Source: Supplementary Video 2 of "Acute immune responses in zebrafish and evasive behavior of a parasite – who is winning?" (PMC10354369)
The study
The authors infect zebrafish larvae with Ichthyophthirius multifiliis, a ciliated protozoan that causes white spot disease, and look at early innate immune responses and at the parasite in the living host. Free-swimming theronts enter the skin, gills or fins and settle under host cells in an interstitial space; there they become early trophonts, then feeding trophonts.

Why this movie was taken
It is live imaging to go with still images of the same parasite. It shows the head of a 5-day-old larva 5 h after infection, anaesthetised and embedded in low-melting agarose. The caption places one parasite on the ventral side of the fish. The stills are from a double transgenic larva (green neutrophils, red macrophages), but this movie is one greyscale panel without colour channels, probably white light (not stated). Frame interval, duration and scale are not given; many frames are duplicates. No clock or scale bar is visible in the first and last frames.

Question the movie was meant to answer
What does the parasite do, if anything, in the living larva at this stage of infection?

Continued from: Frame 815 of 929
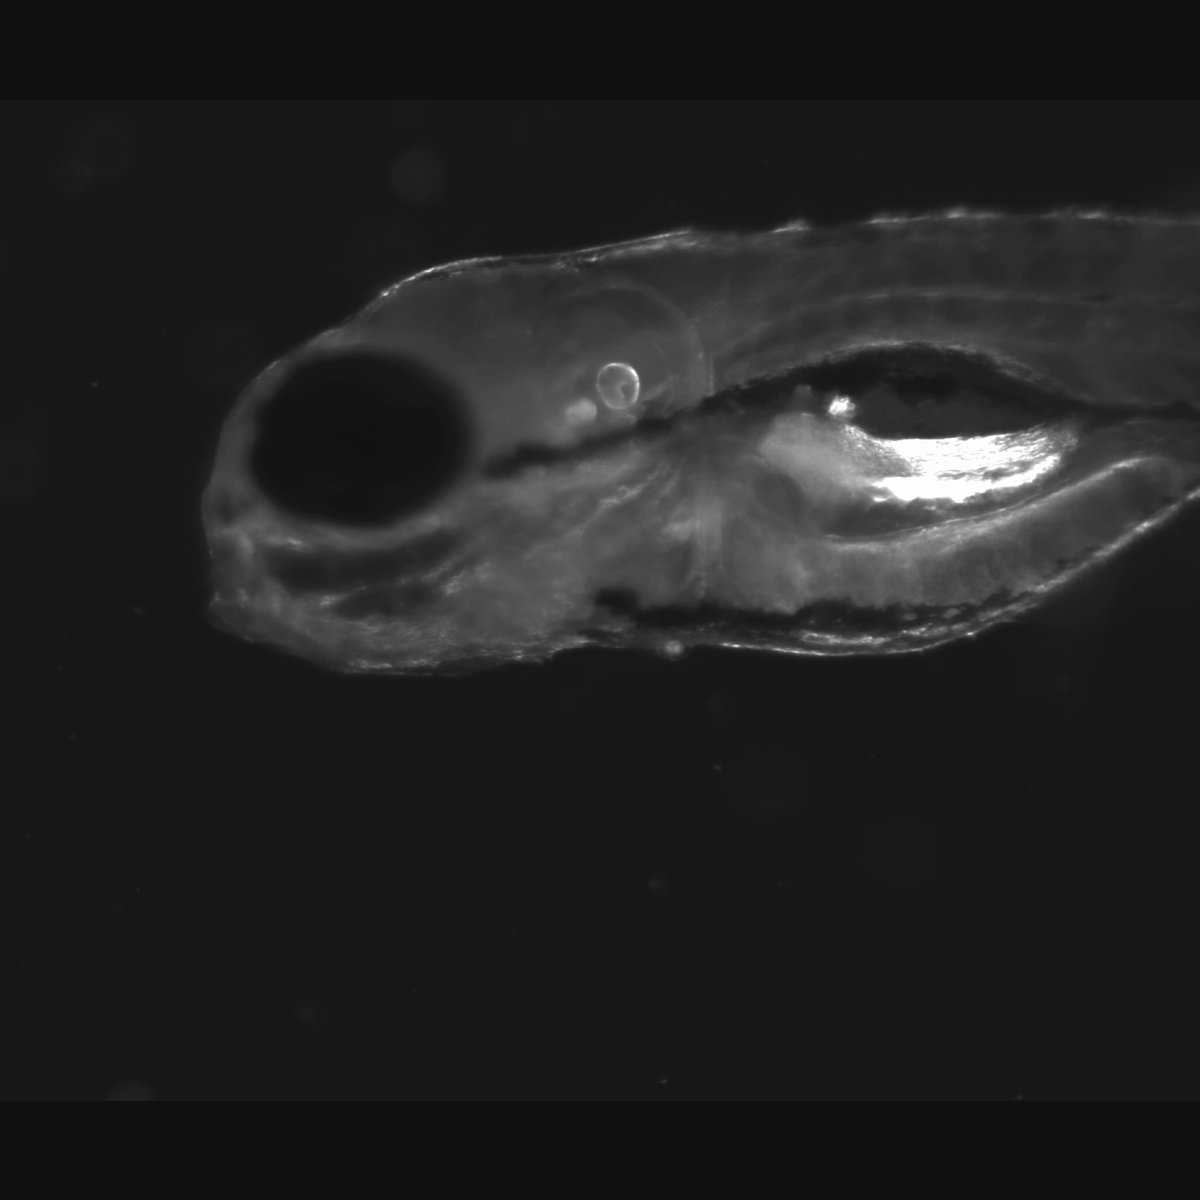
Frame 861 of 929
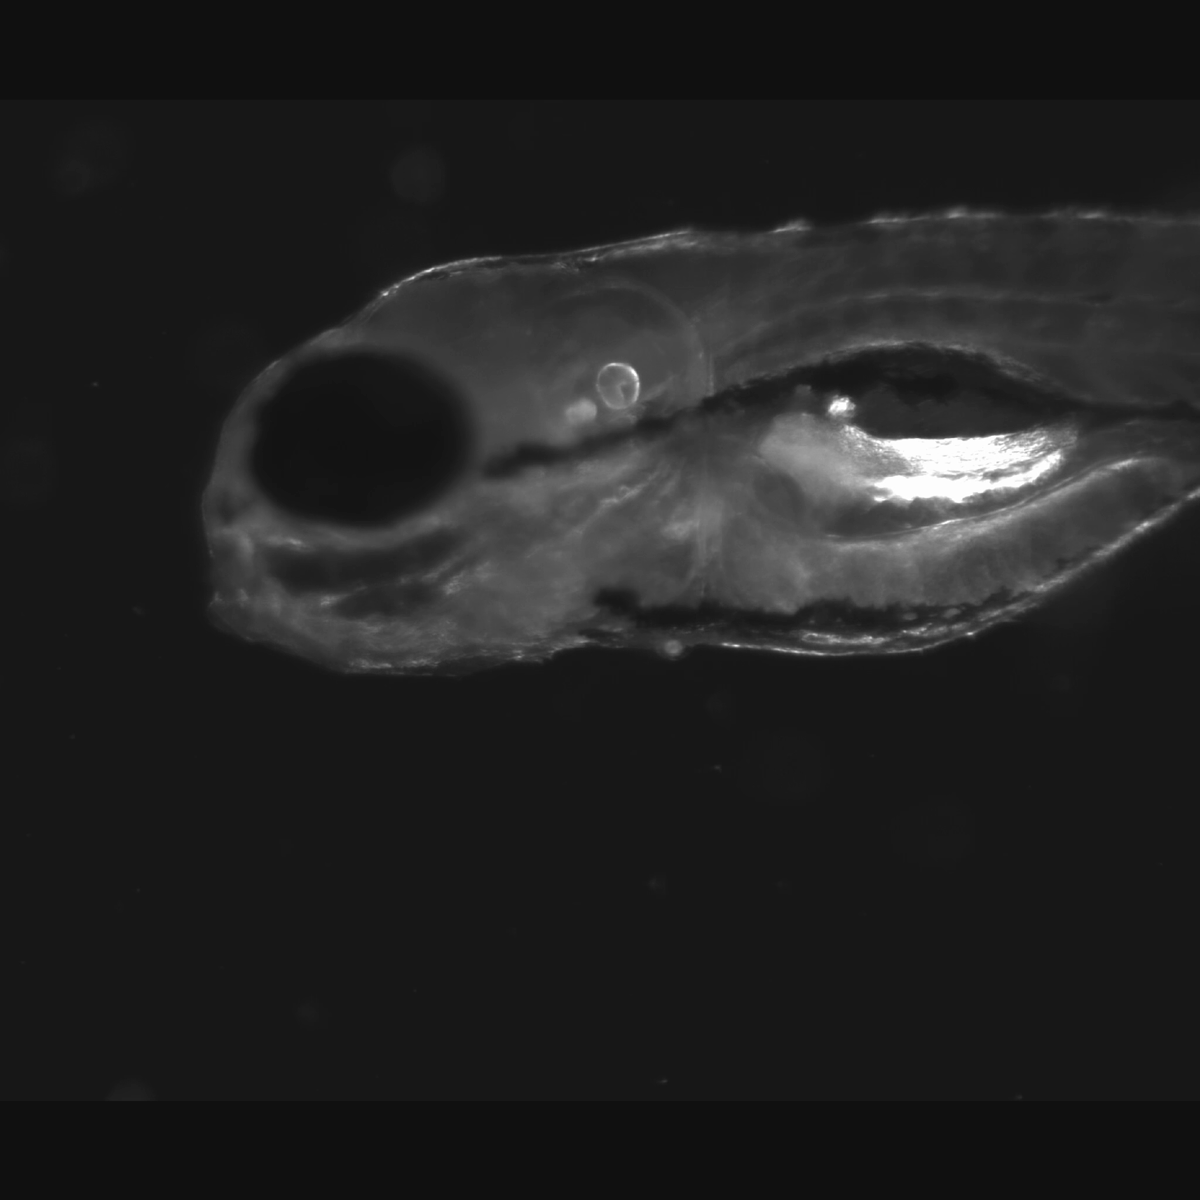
The parasite completes about half a turn, its outer edge sweeping toward the head, at a rate close to one turn per hundred frames. Its patches can be followed round in order, so the rotation is steady and not flicker. The cell keeps its place and size in the belly skin, and the skin beside it keeps its contour.

The fourth gut wave moves under the tailward end of the swim bladder's reflective lining and begins to weaken there. Behind it, the crest of the intestine's upper border has flattened back toward its raised shape. The wave took about as long as the earlier ones to cover this distance, which supports a regular rhythm.

The heart beats on at an unchanged pace above the parasite, and the tissue band behind the gills moves with it.

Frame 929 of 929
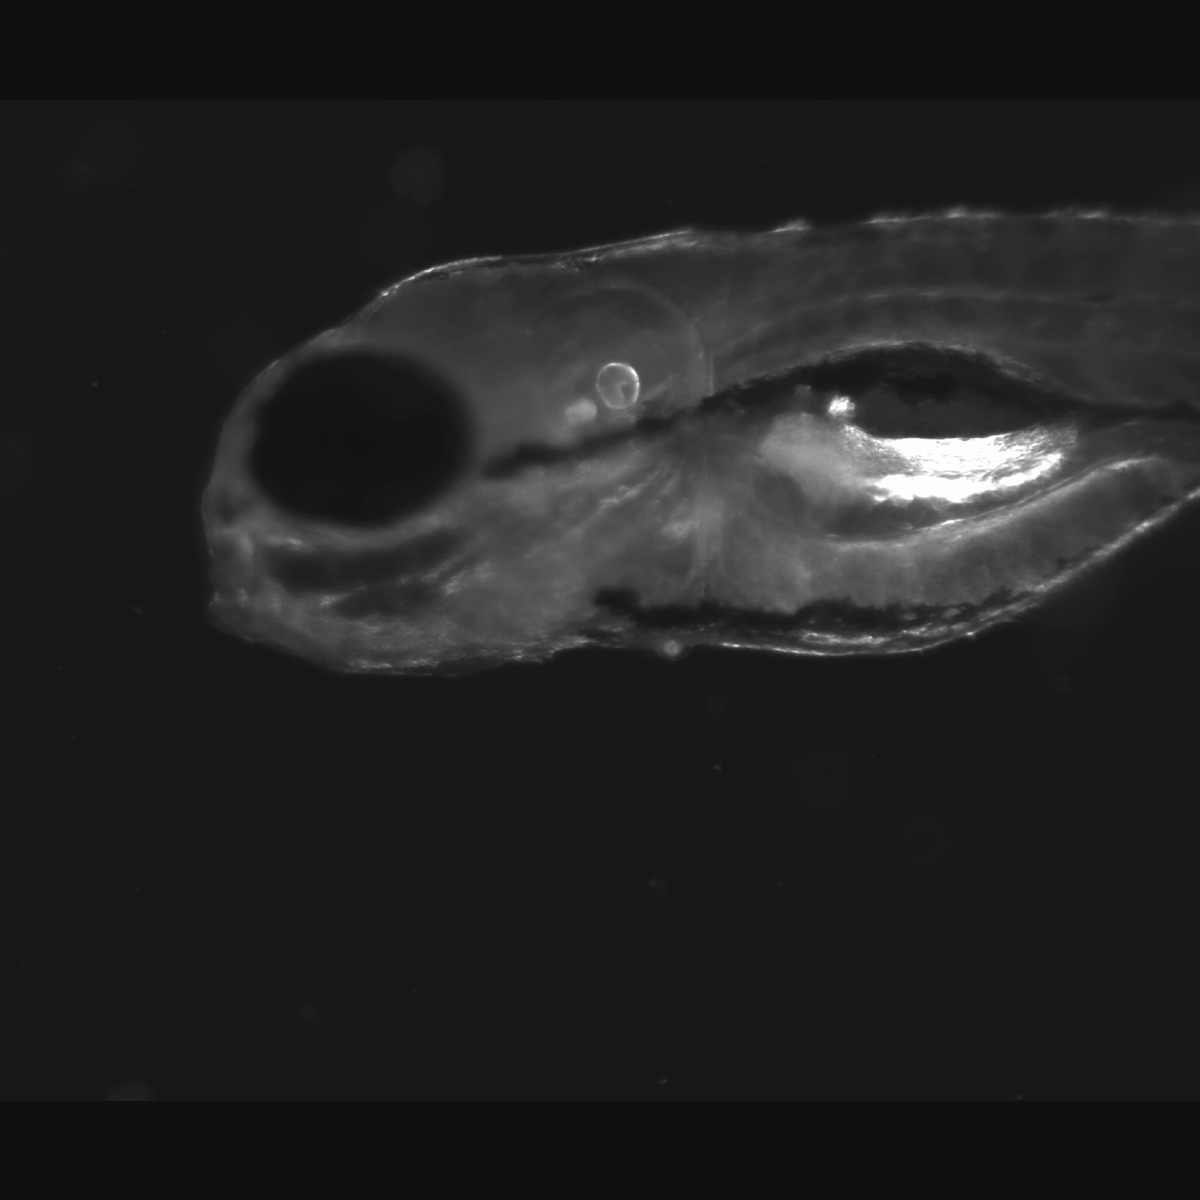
The parasite ends the movie still rotating. It makes a further two thirds of a turn or so, its outer edge sweeping toward the head, and this last run adds up to roughly two and a half turns without a reversal since about frame 660. Over the whole movie it has reversed several times, paused and probably rolled, yet its centre has moved by only a small fraction of its width and it has not visibly grown. That fits a cell that has finished invading and now turns in its pocket as an early trophont. What the turning achieves is not shown. In other work it accompanies feeding trophonts enclosed in epidermis (PMC7507210).

The gut is between waves at its tailward end: the fourth dip has left, and the crest of the intestine's upper border is raised and smooth, with no new dip starting. The heart still beats steadily, so the host is alive at the end.

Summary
The system is a small ciliate living in the thin skin of a zebrafish larva. From other work, an invading theront settles beneath host cells and becomes a feeding trophont, and the trophont rotates continuously in its epidermal enclosure (PMC7507210). Times can only be given as frame numbers.

The rounded body at the front of the belly skin turns in place throughout the movie. Its outer edge sweeps toward the head until about frame 60, toward the tail until about 195, toward the head until about 365, and toward the tail again until about 455. It then rocks and probably rolls out of plane until about 650, and finally turns with its outer edge sweeping toward the head, about two and a half turns by frame 929. Its centre, size and neighbouring skin stay the same.

The host's heart beats just above it, about every six frames at my sampling, or faster if beats fall between sampled frames. The intestine's upper border carries shallow dips that travel from tail to head. They pass the stretch behind the swim bladder near frames 67, 309, 551 and 799.

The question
The parasite is active: it rotates within its pocket, changes speed and reverses direction, but does not migrate or visibly grow. Patches inside it circle in order, while the skin beside it and the ear show no such rotation, and neither the heartbeat nor the gut waves share its timing. A host cell or debris would not do this, so I am fairly confident of its identity. At its steadiest it takes about 70 to 100 frames per turn.

This fits a theront that has finished invading and settled as an early trophont. Ciliary beating is the likely motor, but cilia are not resolved. The movie does not show its depth in the skin, whether it feeds, or how immune cells respond.

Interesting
First, the parasite reverses, sometimes after a pause, and then commits to one long run. It may be changing its ciliary power stroke after contact with the pocket wall, or steering for another reason. I am confident of the reversals and unsure of the cause. Fast, high-magnification imaging of the cilia, with host cells labelled, would test it.

Second, the gut waves run toward the head at a regular spacing of about 245 frames. In other larvae, contraction waves can spread to the oral side, whereas weaker rhythmic waves moved toward the tail (PMC8821699). These could be mixing waves of the front gut, or altered by anaesthetic or infection. I am fairly sure of the direction. Whether the gut truly narrows is uncertain, because only the upper wall visibly moves. Motion maps in infected and uninfected larvae at several anaesthetic doses would separate these.

Third, faint, unfocused round bodies lie outside and over the larva. Two that I followed below the belly wander slowly and stay in view from frame 1 to frame 929, rather than crossing the field. This fits drifting bodies better than swimming theronts, with low confidence because they are out of focus. Tracking them in focus, with parasite-free controls, would decide.

